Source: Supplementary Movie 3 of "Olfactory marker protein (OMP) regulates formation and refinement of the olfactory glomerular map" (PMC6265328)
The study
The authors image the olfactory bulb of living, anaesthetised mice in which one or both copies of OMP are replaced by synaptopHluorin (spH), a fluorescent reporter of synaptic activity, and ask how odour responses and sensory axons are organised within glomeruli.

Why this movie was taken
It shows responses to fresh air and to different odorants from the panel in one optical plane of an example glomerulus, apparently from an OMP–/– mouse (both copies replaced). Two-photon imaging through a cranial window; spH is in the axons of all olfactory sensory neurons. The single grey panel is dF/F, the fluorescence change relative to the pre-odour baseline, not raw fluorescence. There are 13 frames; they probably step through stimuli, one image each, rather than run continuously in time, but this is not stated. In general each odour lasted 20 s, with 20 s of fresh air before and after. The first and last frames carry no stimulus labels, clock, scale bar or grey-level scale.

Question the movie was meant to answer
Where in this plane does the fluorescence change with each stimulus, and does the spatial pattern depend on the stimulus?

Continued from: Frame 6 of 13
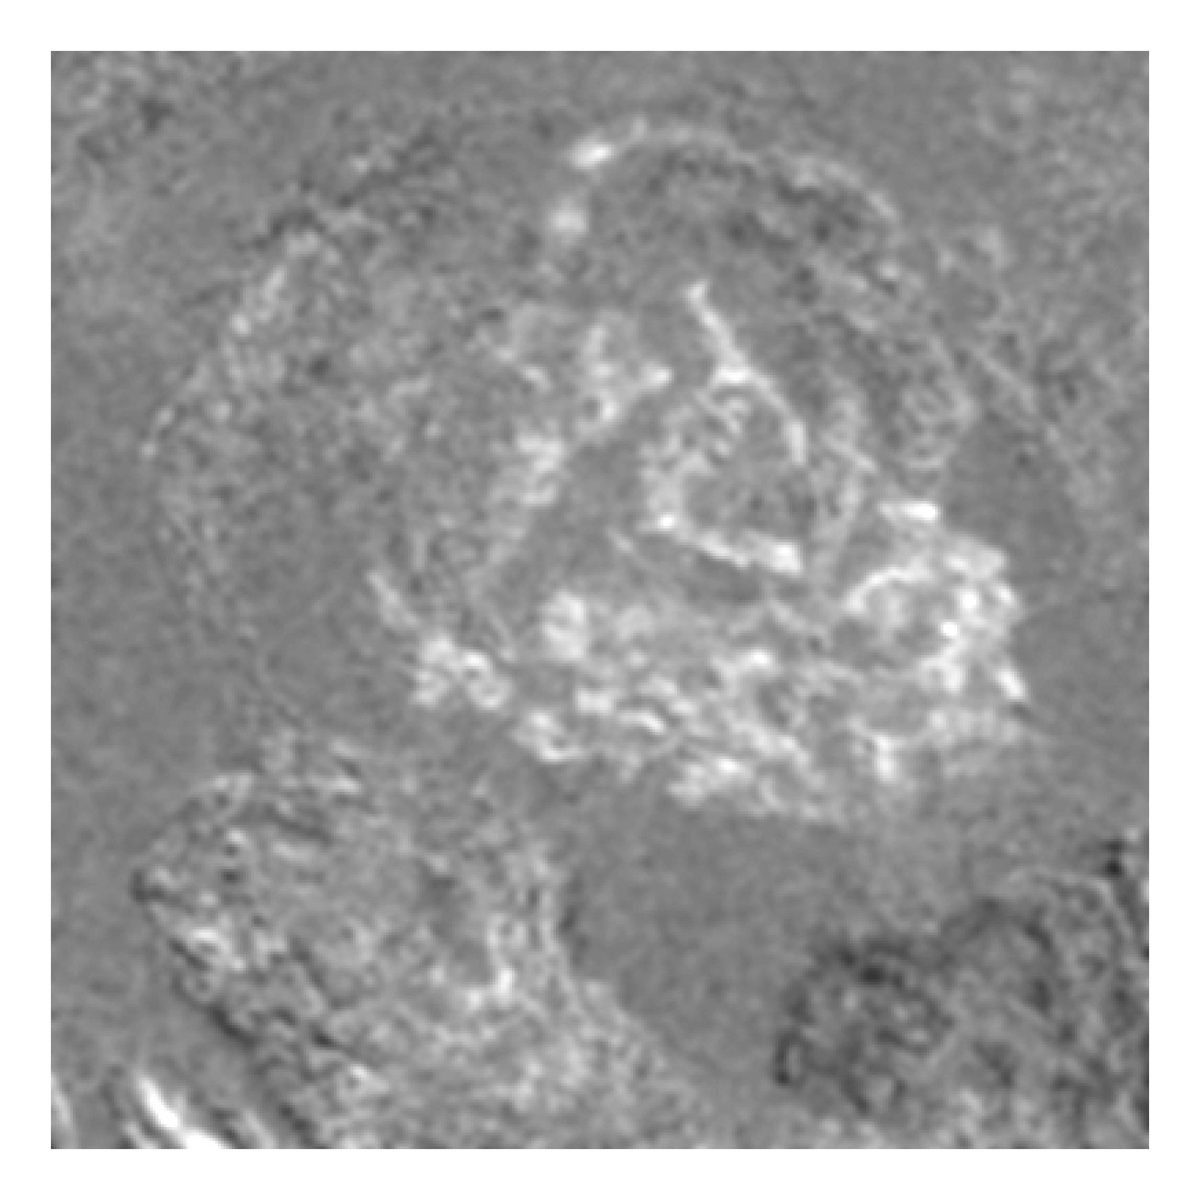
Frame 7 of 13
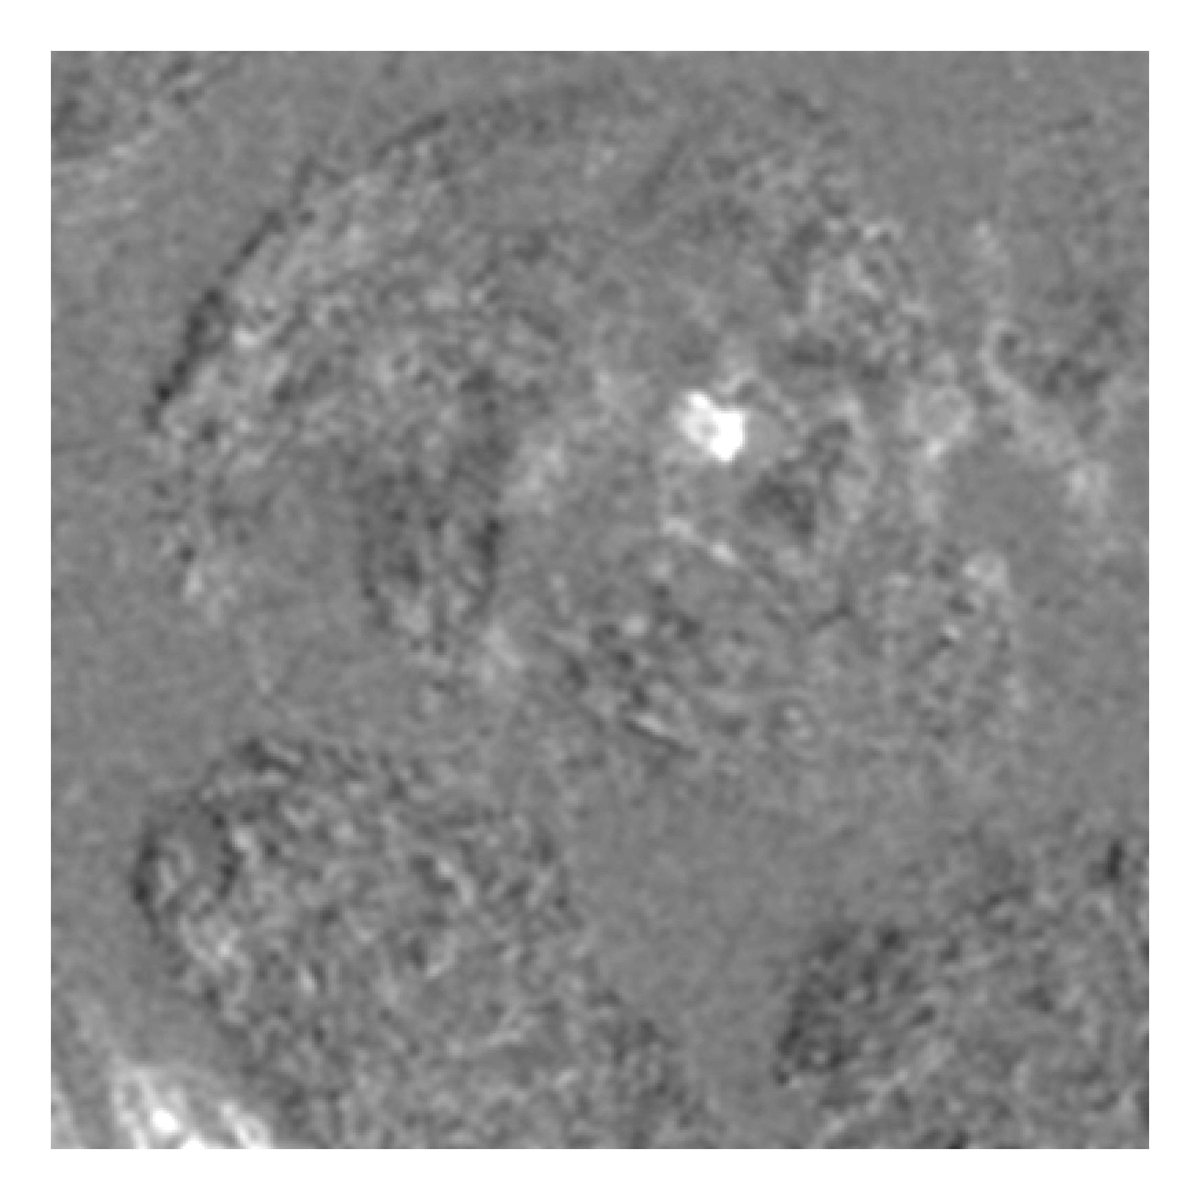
A small group of sensory axon terminals near the centre now releases vesicles strongly while almost all the others fall quiet, so this stimulus is probably an odour detected by very few of the axons here. The spH rise is confined to a compact, lobed cluster, apparently the one that responded in the third frame and dropped out during the broad response. The marginal patch, band and branched strands of the last frame are back near baseline, apart from a few faint traces.

The cluster can thus be silent while its neighbours respond and active while they are silent, which a fixed difference in release strength cannot produce. Its brightening without a matching dark edge also argues against movement. This strengthens the case for a third response type, probably a few axons, or even one axon's terminal arbor, carrying a different receptor, although local presynaptic inhibition could still shape the pattern.

The patch at the field's edge releases strongly as well, as it did with the cluster in the third frame, and it was silent when the cluster dropped out in the fourth. The two may share an odour preference. The nearer neighbouring glomeruli show no clear evoked release.

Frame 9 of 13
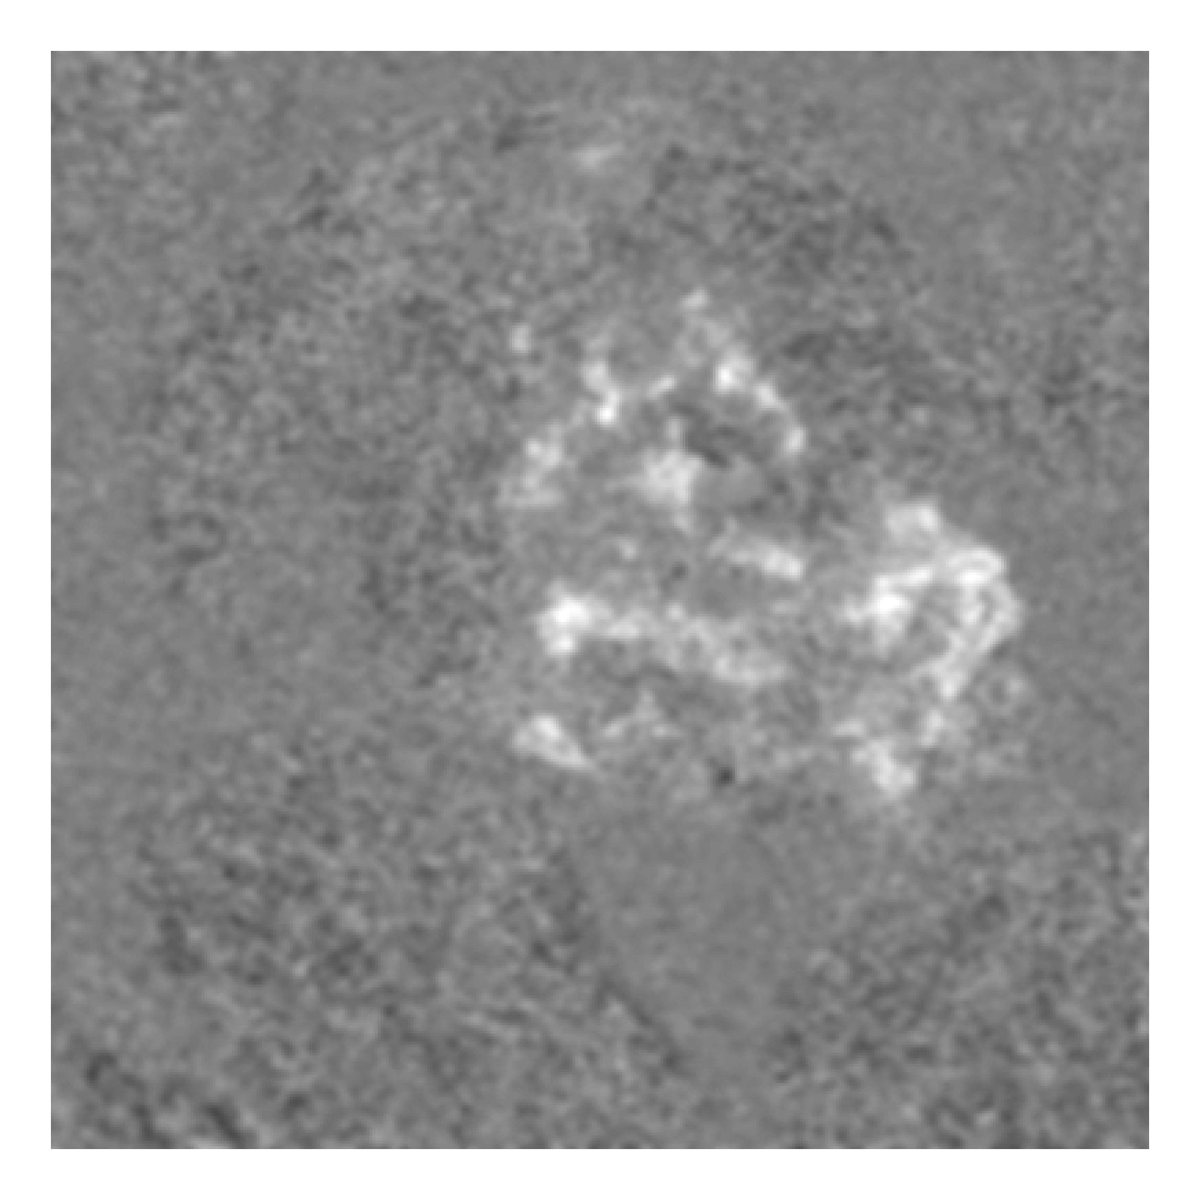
Sensory axons through one side and the centre of the glomerulus are releasing vesicles again; probably another odour has activated their receptor. In the intervening frame 8 no group responded. Instead the outer crescent dimmed almost throughout, and the small outside tuft that dimmed in the third frame dimmed again. With no matching bright edge, this could be reduced ongoing release, or a focus shift.

SpH now rises in a folded patch at the margin, a band beside it, and beaded strands that arch around a quiet pocket. The layout resembles the sixth frame's response, but the far-border arc is reduced to a faint trace at one end, so those axons may be separately tuned or less sensitive to this odour.

The central cluster that fired alone in frame 7 lies within this pocket and is at or slightly below baseline, close beside active terminals. It spans under a tenth of the glomerulus, roughly 6-7 µm if this one is near the typical 78 µm (PMC12686850), or probably several boutons. Differently tuned axons therefore seem to interleave on that fine scale as well as occupy larger domains, which two abutting glomeruli would not explain; very local presynaptic inhibition still could.

The opposite side and neighbouring glomeruli stay near baseline, with little movement. The patch at the field's edge is silent along with the cluster.

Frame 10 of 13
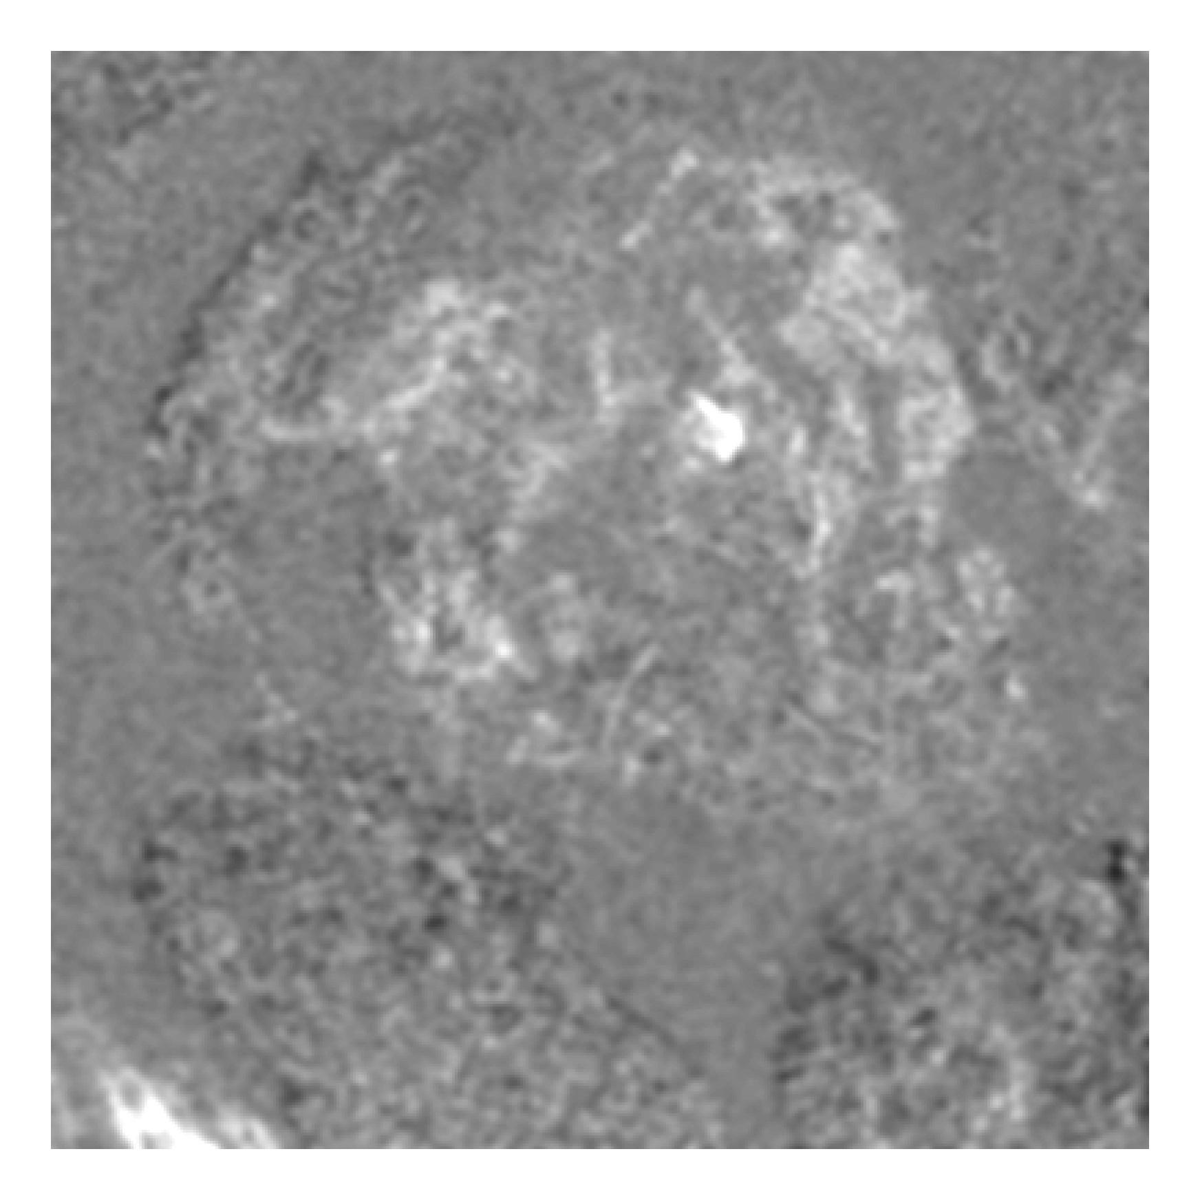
Sensory axons with a different tuning are now releasing vesicles, probably to a new odour, while the group active in the last frame falls nearly quiet. The central cluster gives the strongest spH rise in the glomerulus, filling the pocket that was at or slightly below baseline. A more moderate rise covers the border patch, patches and strands on the far side, and fine branches between them. The previously bright margin and band keep only faint granules and strands.

This layout resembles the third frame's, so the same axon groups can apparently be recruited again. The cluster responds far more strongly than the axons around it, as expected if its receptor is better matched to this odour, though vesicle pool size or inhibition could also set the difference.

The patch at the field's edge also brightens strongly, as it did with the cluster in frames 3 and 7; both were silent in frames 4 and 9. The cluster may therefore be stray axons carrying that patch's receptor, but overlapping tuning would look the same. The outer crescent's dark rim and the other neighbours' mottling still suggest mostly movement.

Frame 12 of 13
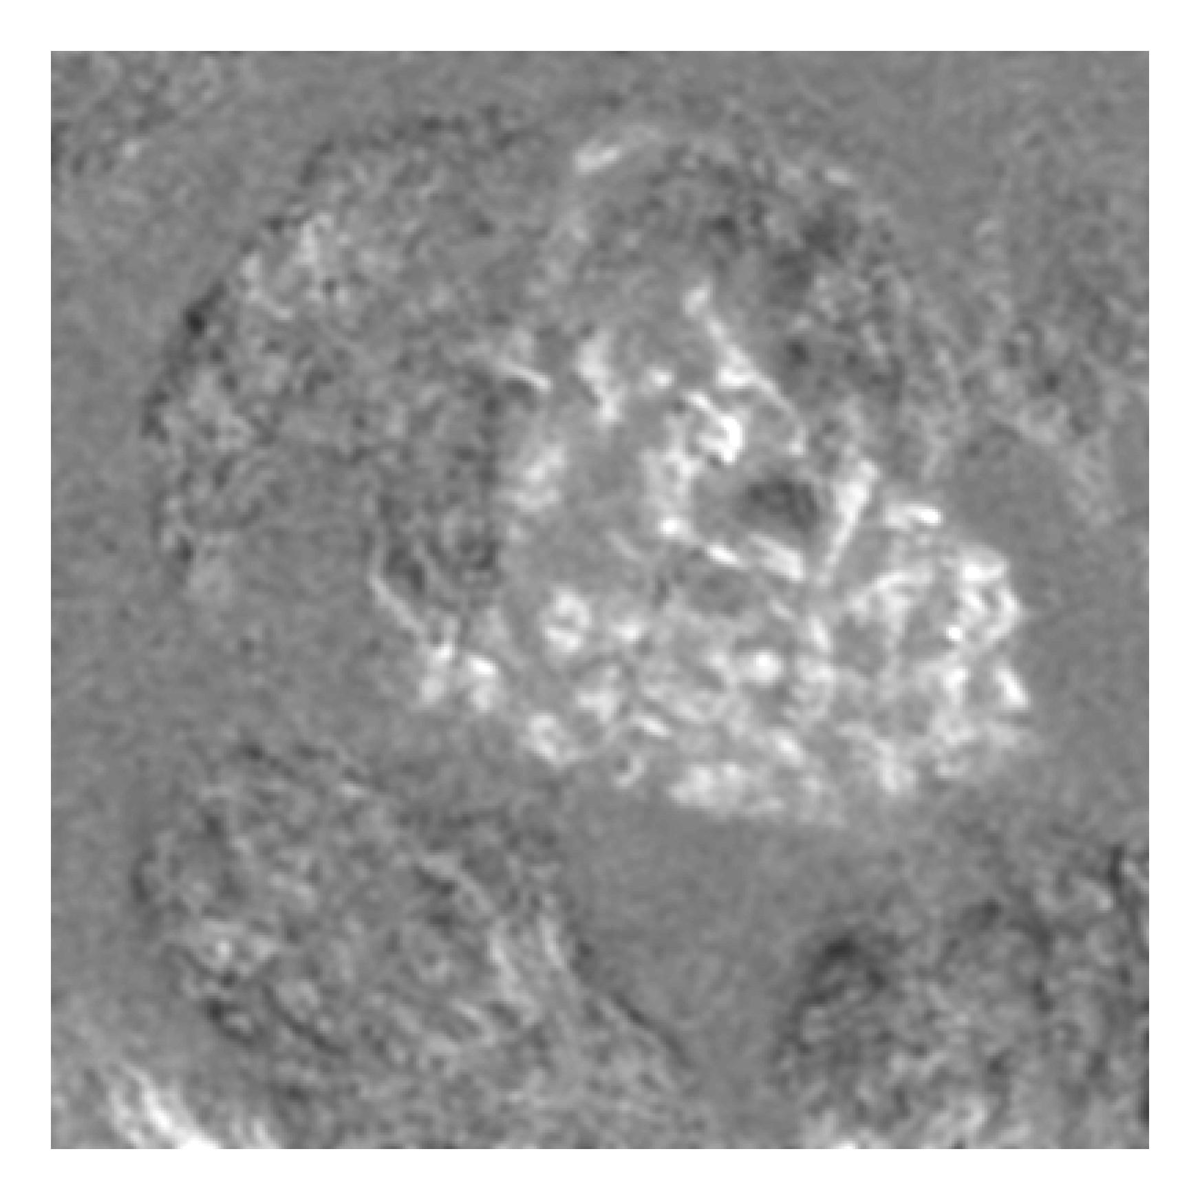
Sensory axons of the margin group are releasing vesicles strongly again, probably to an odour their receptor binds, after an intervening stimulus drove the central cluster almost alone. SpH rises in bouton-like spots packed along one margin, and in strands around a quiet pocket beside the cluster. The thin far-border arc is back, weaker than in frame 6 but clearer than the trace in frame 9, while the margin group's rise differs much less between these frames. A graded change like this suggests lower sensitivity as readily as a separate receptor.

The border patch that responded in frame 10 is near baseline overall, with scattered darker flecks. Odour-evoked inhibition of ongoing release could darken those, as could movement.

A hook-shaped part of the cluster site is active too, either a weaker cluster response or a margin-group axon running along it. The patch at the field's edge was bright when the cluster fired alone and is now dimmer but still active. This repeated pairing strengthens the stray-axon idea, without excluding overlapping tuning.

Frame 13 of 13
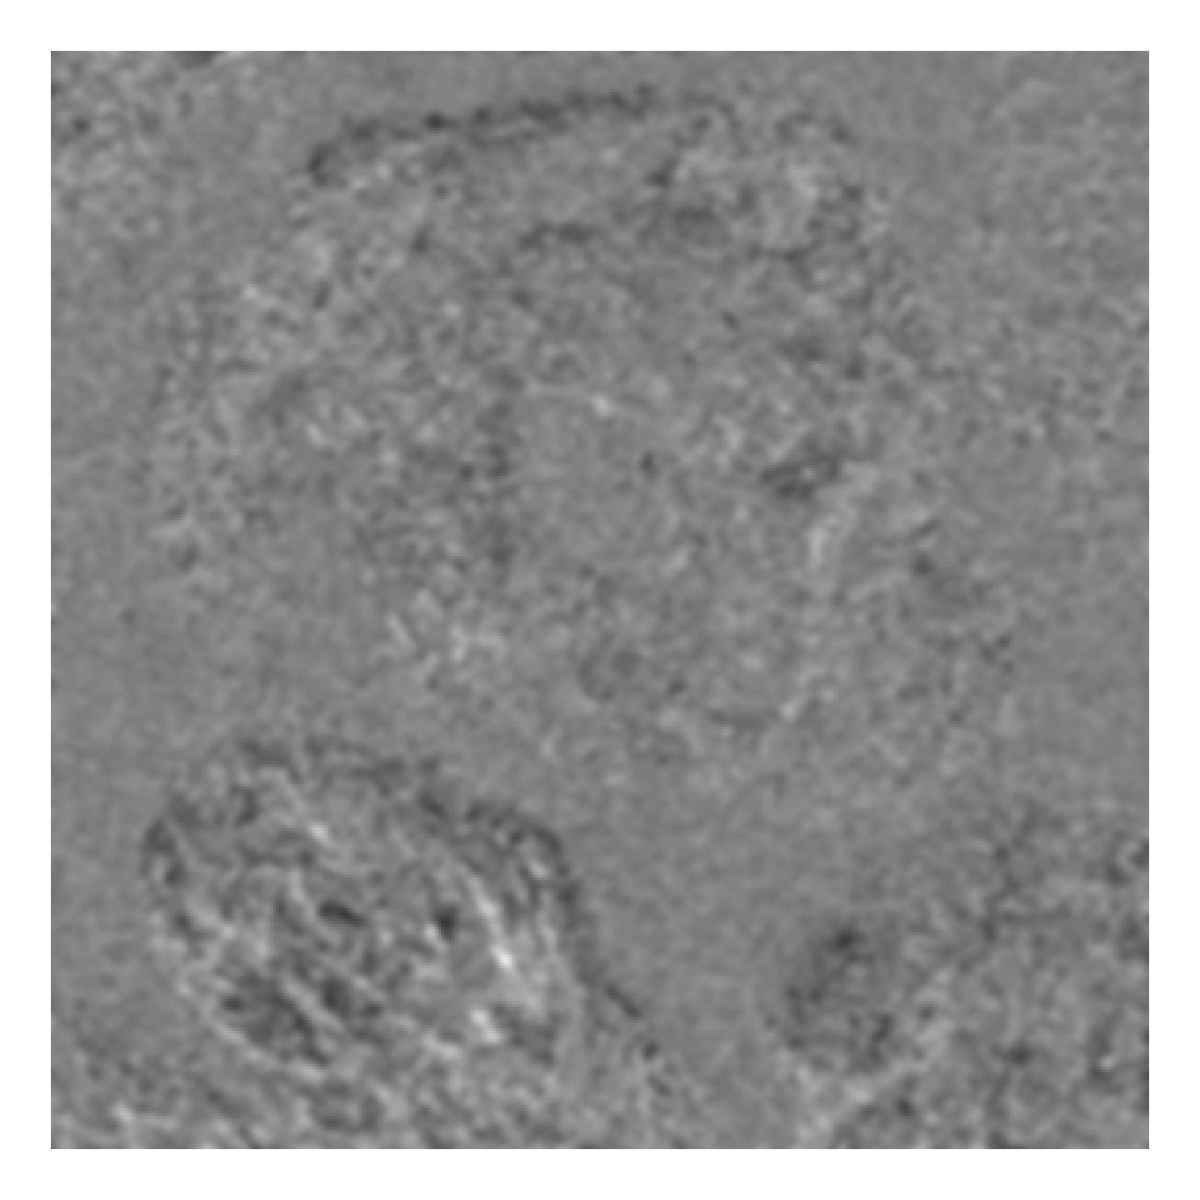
Sensory axons throughout the glomerulus are quiet again, so this is probably fresh air or an odour that none of the receptors here detects at this concentration. The margin group's boutons, the strands around the pocket and the far-border arc have all lost their spH rise, and the patch at the field's edge is nearly silent too. As in frame 5, no dark imprint of the last pattern remains, so the vesicles had probably been retrieved and re-acidified before this trial's baseline.

The pocket still holds a small dark spot, now beside a pale streak and with no active neighbours. Movement could explain that pair, so I would put less weight on local inhibition for its dip in frame 12. One neighbouring glomerulus shows strong light and dark streaks, again mostly movement.

Across the movie, separable axon groups recur in stimulus-dependent combinations, which favours mixed receptor identities in this glomerulus, although the responses alone do not identify the receptors.

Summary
Olfactory sensory axons convert odour binding at their receptors into transmitter release within a glomerulus. SynaptopHluorin brightens as their vesicles fuse, so dF/F reports net exocytosis. There is no clock, so I give frame numbers. The terminals were quiet in frame 1. A margin group released strongly in frame 2, then a border patch, far-side band and small central cluster in frame 3. Most axons except the cluster responded together in frame 4, and all fell silent in frame 5. The margin group returned in frames 6, 9 and 12, alternating with the cluster, which was almost alone in frames 7 and 11 and joined border and far-side axons in frame 10. Frames 8 and 13 showed no evoked rise in the glomerulus, though the outer crescent dimmed in frame 8. Groups of terminals therefore turned on and off reversibly, in recurring combinations. Axons sharing one receptor should respond together, so the simplest explanation is that this glomerulus holds several receptor identities, probably three or more. Local inhibition could also shape the patterns.

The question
Release occurs in separable places: the margin and adjoining band, the border and far-side patches, and the central cluster. Their combinations differ between images. Frames 3 and 9 are nearly complementary, frames 3 and 10 resemble each other, as do 2, 6, 9 and 12, and frame 4 shows most groups together. Frames 1, 5 and 13 serve as quiet comparisons. The movie clearly shows that the response pattern is not fixed. It only partly shows dependence on stimulus, because no stimulus labels appear: I cannot assign patterns to odours, identify fresh air or recognise true repeats. Movement explains many faint paired edges, but not the strong, recurring domains. Receptor identity and the effect of losing OMP are not tested here.

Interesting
The cluster and the patch at the field's edge rose and fell together across the 13 images (correlation about 0.97). Both were bright in frames 3, 7, 10 and 11, weaker in frames 6 and 12, and silent in frames 4 and 9. The cluster may be stray axons carrying that patch's receptor. I am fairly confident that their tuning is similar, but less so that they share a receptor, because overlapping tuning would look the same. Larger odour panels, axon tracing and receptor labelling would test it.

The outer crescent dimmed almost throughout in frame 8, without a bright edge to match. Ongoing release may have been suppressed, perhaps by dopamine or GABA, since D2-type receptors on these terminals, and GABA-B receptors in the bulb, mediate presynaptic inhibition (PMC7304284). Confidence is low, because a focus shift could dim it too. The cluster is weaker evidence: in frame 4 it averaged about baseline, with dark flecks. Motion-corrected volumes with and without receptor blockers would test it.

The far-border arc accompanied the margin group clearly in frame 6, more weakly in frame 12 and only as a trace in frame 9. Its axons may carry another receptor or be less sensitive to those odours. I am fairly sure its strength varies separately, but not why. Concentration series with repeats, followed by receptor labelling, could distinguish these.

